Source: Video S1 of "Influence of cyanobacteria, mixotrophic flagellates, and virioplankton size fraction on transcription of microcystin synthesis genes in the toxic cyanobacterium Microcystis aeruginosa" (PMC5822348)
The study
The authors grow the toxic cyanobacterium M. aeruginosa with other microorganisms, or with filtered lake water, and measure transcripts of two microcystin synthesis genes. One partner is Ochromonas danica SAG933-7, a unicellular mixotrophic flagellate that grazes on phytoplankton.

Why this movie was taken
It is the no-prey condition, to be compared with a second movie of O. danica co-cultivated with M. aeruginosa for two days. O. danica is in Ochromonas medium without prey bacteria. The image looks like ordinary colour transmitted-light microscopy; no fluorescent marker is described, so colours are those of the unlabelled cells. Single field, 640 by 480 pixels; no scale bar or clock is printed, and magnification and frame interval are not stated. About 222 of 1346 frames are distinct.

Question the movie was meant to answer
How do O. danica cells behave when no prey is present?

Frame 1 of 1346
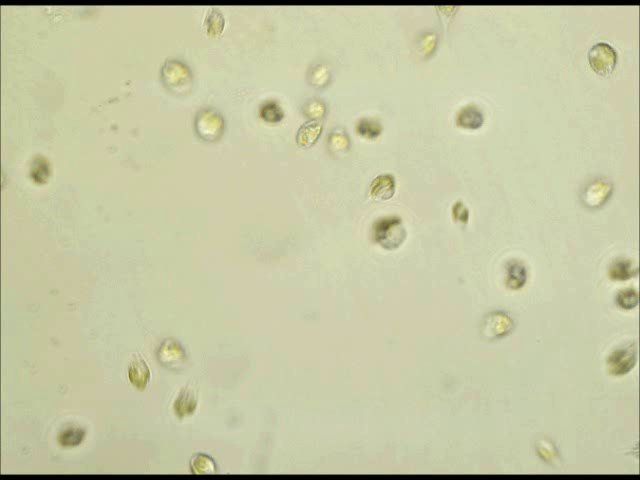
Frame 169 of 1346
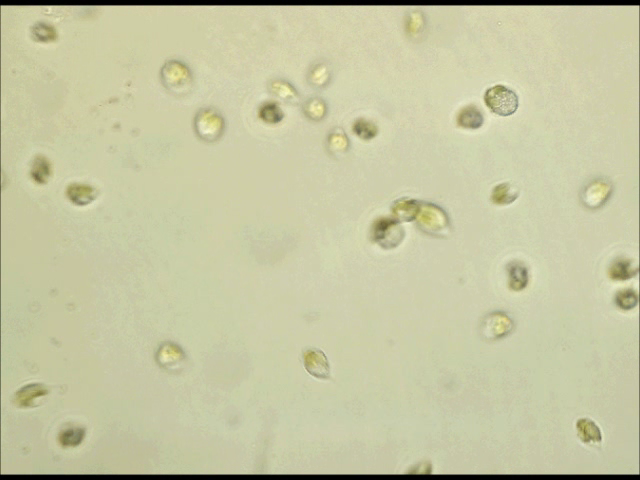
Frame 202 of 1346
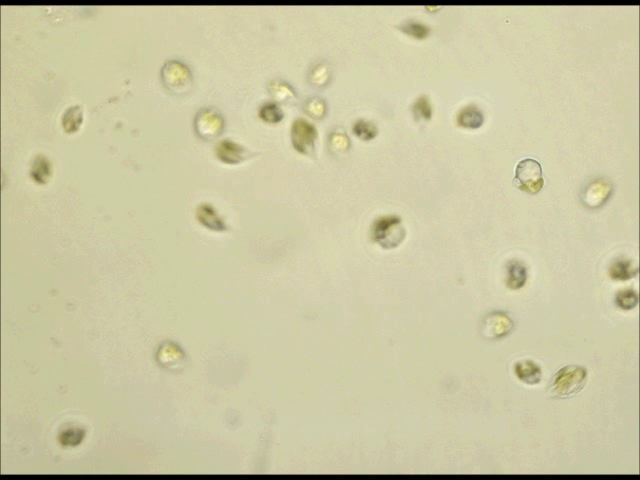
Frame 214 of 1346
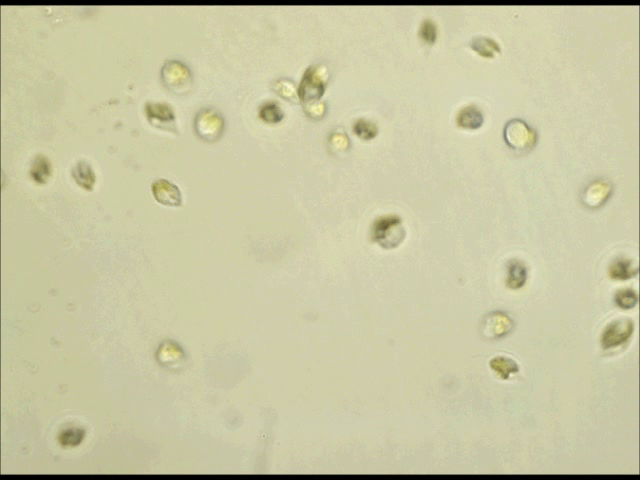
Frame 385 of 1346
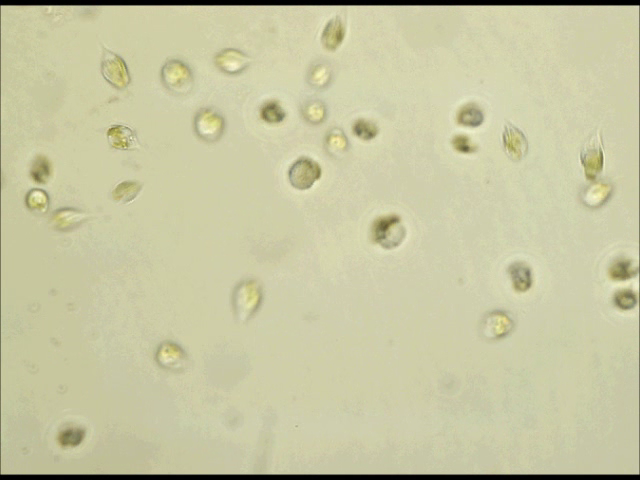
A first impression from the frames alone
One settled cell, or the glass beside it, is reused as a tail-holding site by successive cells. Seen: the tear-shaped cell keeps its narrow end aimed at this cell from the start to about frame 345, swinging from one side of it to the other. At frame 805 an oval cell lies with its narrower end against the same neighbour. From about 976 to 1189 the large tapered cell keeps its tail tip on or at the edge of it. Known: Ochromonas can anchor by its posterior end. Inference: the spot may carry adhesive material, an old stalk or a scratch, or the settled cell may itself be a foothold, so that anchoring is guided by the surface. Depth overlap and chance remain possible, because the site lies in the densest cluster and no stalk is resolved.

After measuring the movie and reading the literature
One swimmer tethers near a settled cell; reuse unproven
In this one movie, one of the three named visitors looks tethered by its tail at or under a settled neighbour, one lingers there without a fixed tail tip and one only swims past, so reuse of the spot as an anchoring site is not shown.

Reuse of the site is not supported: of three named visitors, one looks tethered, one lingers without a fixed visible tip, and one swims past. Focus depth and adhesive material cannot be tested here.

Ochromonas danica swims flagella first and can hold on by its narrow rear end. The first reader proposed that one small settled cell (S, near x 315, y 110), or the glass beside it, serves successive cells as a tail-holding site.

The tear-shaped cell is probably tethered. Its orange, eyespot-like dot is at the blunt end, so the narrow end is read as the rear. In frames 1-121 it hangs below S with its tip near (322,122). It swings between 118 and 136, and the tip then stays near (303,103) to about 301. These positions are about 27 px apart, each 14-15 px from S, as expected for a hold on S or hidden directly under it. Against a simple pivot, the body's distance from S varies twofold and axis fits miss S. No thread is resolved within S's halo. It leaves near 330.

The oval cell at 805 crosses S from below (790, 796), leaves to the right (802-805) and swims on, narrow end trailing. The still caught a passage.

The large tapered cell lingers at S's upper-left rim from about 976 to 1189. In 34 images its visible tip moves with its body in y (slope 0.93) and less in x (0.28), where a pinned tip would give about zero. A fine end drawn toward S in a few images leaves a hidden thread possible. At 880-964 the tip points elsewhere, and at 1198-1207 it slides past S.

S is not shown to be pulled: its 1-2 px shift at the swing does not beat a circular-shift null or the controls, and it shows no rebound when the large cell goes.

Uniformly scattered tips would rarely share a neighbour (0.2-2%), but from these bodies' positions a random tail direction reaches some settled cell more than half the time. Lingering cells do tend to be near settled ones (11 events), though the list is contaminated and counterexamples exist.

The paper says only that prey-free cells are motile and cells with prey attach; its O. danica figure is a transcript chart; supplementary Figure S1 could not be viewed. Video S2 cannot test reuse. Nearest opened paper: Poterioochromonas andersenii fixes daughter stalks to mother loricae.

What remains is one transient tether in one movie; its cause is untested. Focus stacks and more movies would be needed.

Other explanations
A. S itself (body, stalk or holdfast) is the foothold of the tear-shaped cell: about 45%, for that cell only. For: tips 27 px apart but equidistant from S. Against: a glass point under S with a hidden tail fits equally; axis fits miss S; the pulling test gave no support: S moved 1-2 px about the swing (core y +0.3 to +0.5 at 94-109, about -1.7 at 130-142) but y r=0.67 had circular-shift p about 0.10, the control lowR gave r=0.42 at p about 0.10 and r=0.80 in x early, and overlying round cells shift S too.
B. Reused adhesive patch or old stalk on the glass: about 8%. For: both long lingerers draw toward S's upper-left rim, and their shared body position is among the most occupied in the field. Against: second tip not fixed, third visitor a fly-by, no stalk seen; S shows no rebound after the large cell leaves (core y -2.2 before, -2.4 after).
C. Depth overlap alone: about 25% for the large cell, about 7% for the tear-shaped cell. For: S is a bright defocused disc and visitors are often sharp. Against, tear-shaped cell: it takes on the same bright-blurred look as S in 160, 169, 205, 241, 277, suggesting similar depth (inference).
D. Slow cells tend to linger near settled cells for other reasons (feeding, probing, flow): about 25%. For: 11 hand-merged events had median distance 28 px to the nearest settled cell against 64 px for uniform placement, p about 0.002. Against: part of the list is subtraction residue or overlap and events are not independent. Counterexamples: (426,34) in frames 1-193 with no settled neighbour; (198,345) in 988-1021 with the tail pointing away.
These overlap and need not sum to one.

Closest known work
Nearest opened: PMC12168102 (passages). In Poterioochromonas andersenii, a relative, the daughter lorica fixes its foot to the mother's lorica cup, so one cell anchored on another is known; lorica-less cells of the genus can hold the substratum by a pseudopodium. Differs: permanent stalks of a colonial loricate species, not transient tail-holding in O. danica.
PMC5822348 (source, opened): attachment to the substratum with prey; no site choice. Pfandl, Posch and Boenigk 2004, cited there, was not opened.
Listing only, not opened: PMC5215566 (flows of mixotrophic haptophytes), PMC4754892 (surface texture and algal colonisation).
Left as new: one transient tail-tether at or under a settled cell in prey-free medium, in one movie. Nine searches were not exhaustive; older chrysophyte work is mostly outside this collection.

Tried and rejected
Stage drift: none. Pivot from body axes: early and late fits disagree and miss S; counted against, though the masks are cut. S's own motion as evidence of pulling: not separable from overlap and controls. First automated tail-tip finder: captured neighbouring cells; replaced by a colour-anchored finder for the large cell, itself imperfect. Dwell clustering p about 0.002: weak hint only, list hand-merged and partly contaminated. Video S2 as a repeat: too short. Supplement image: not viewable.

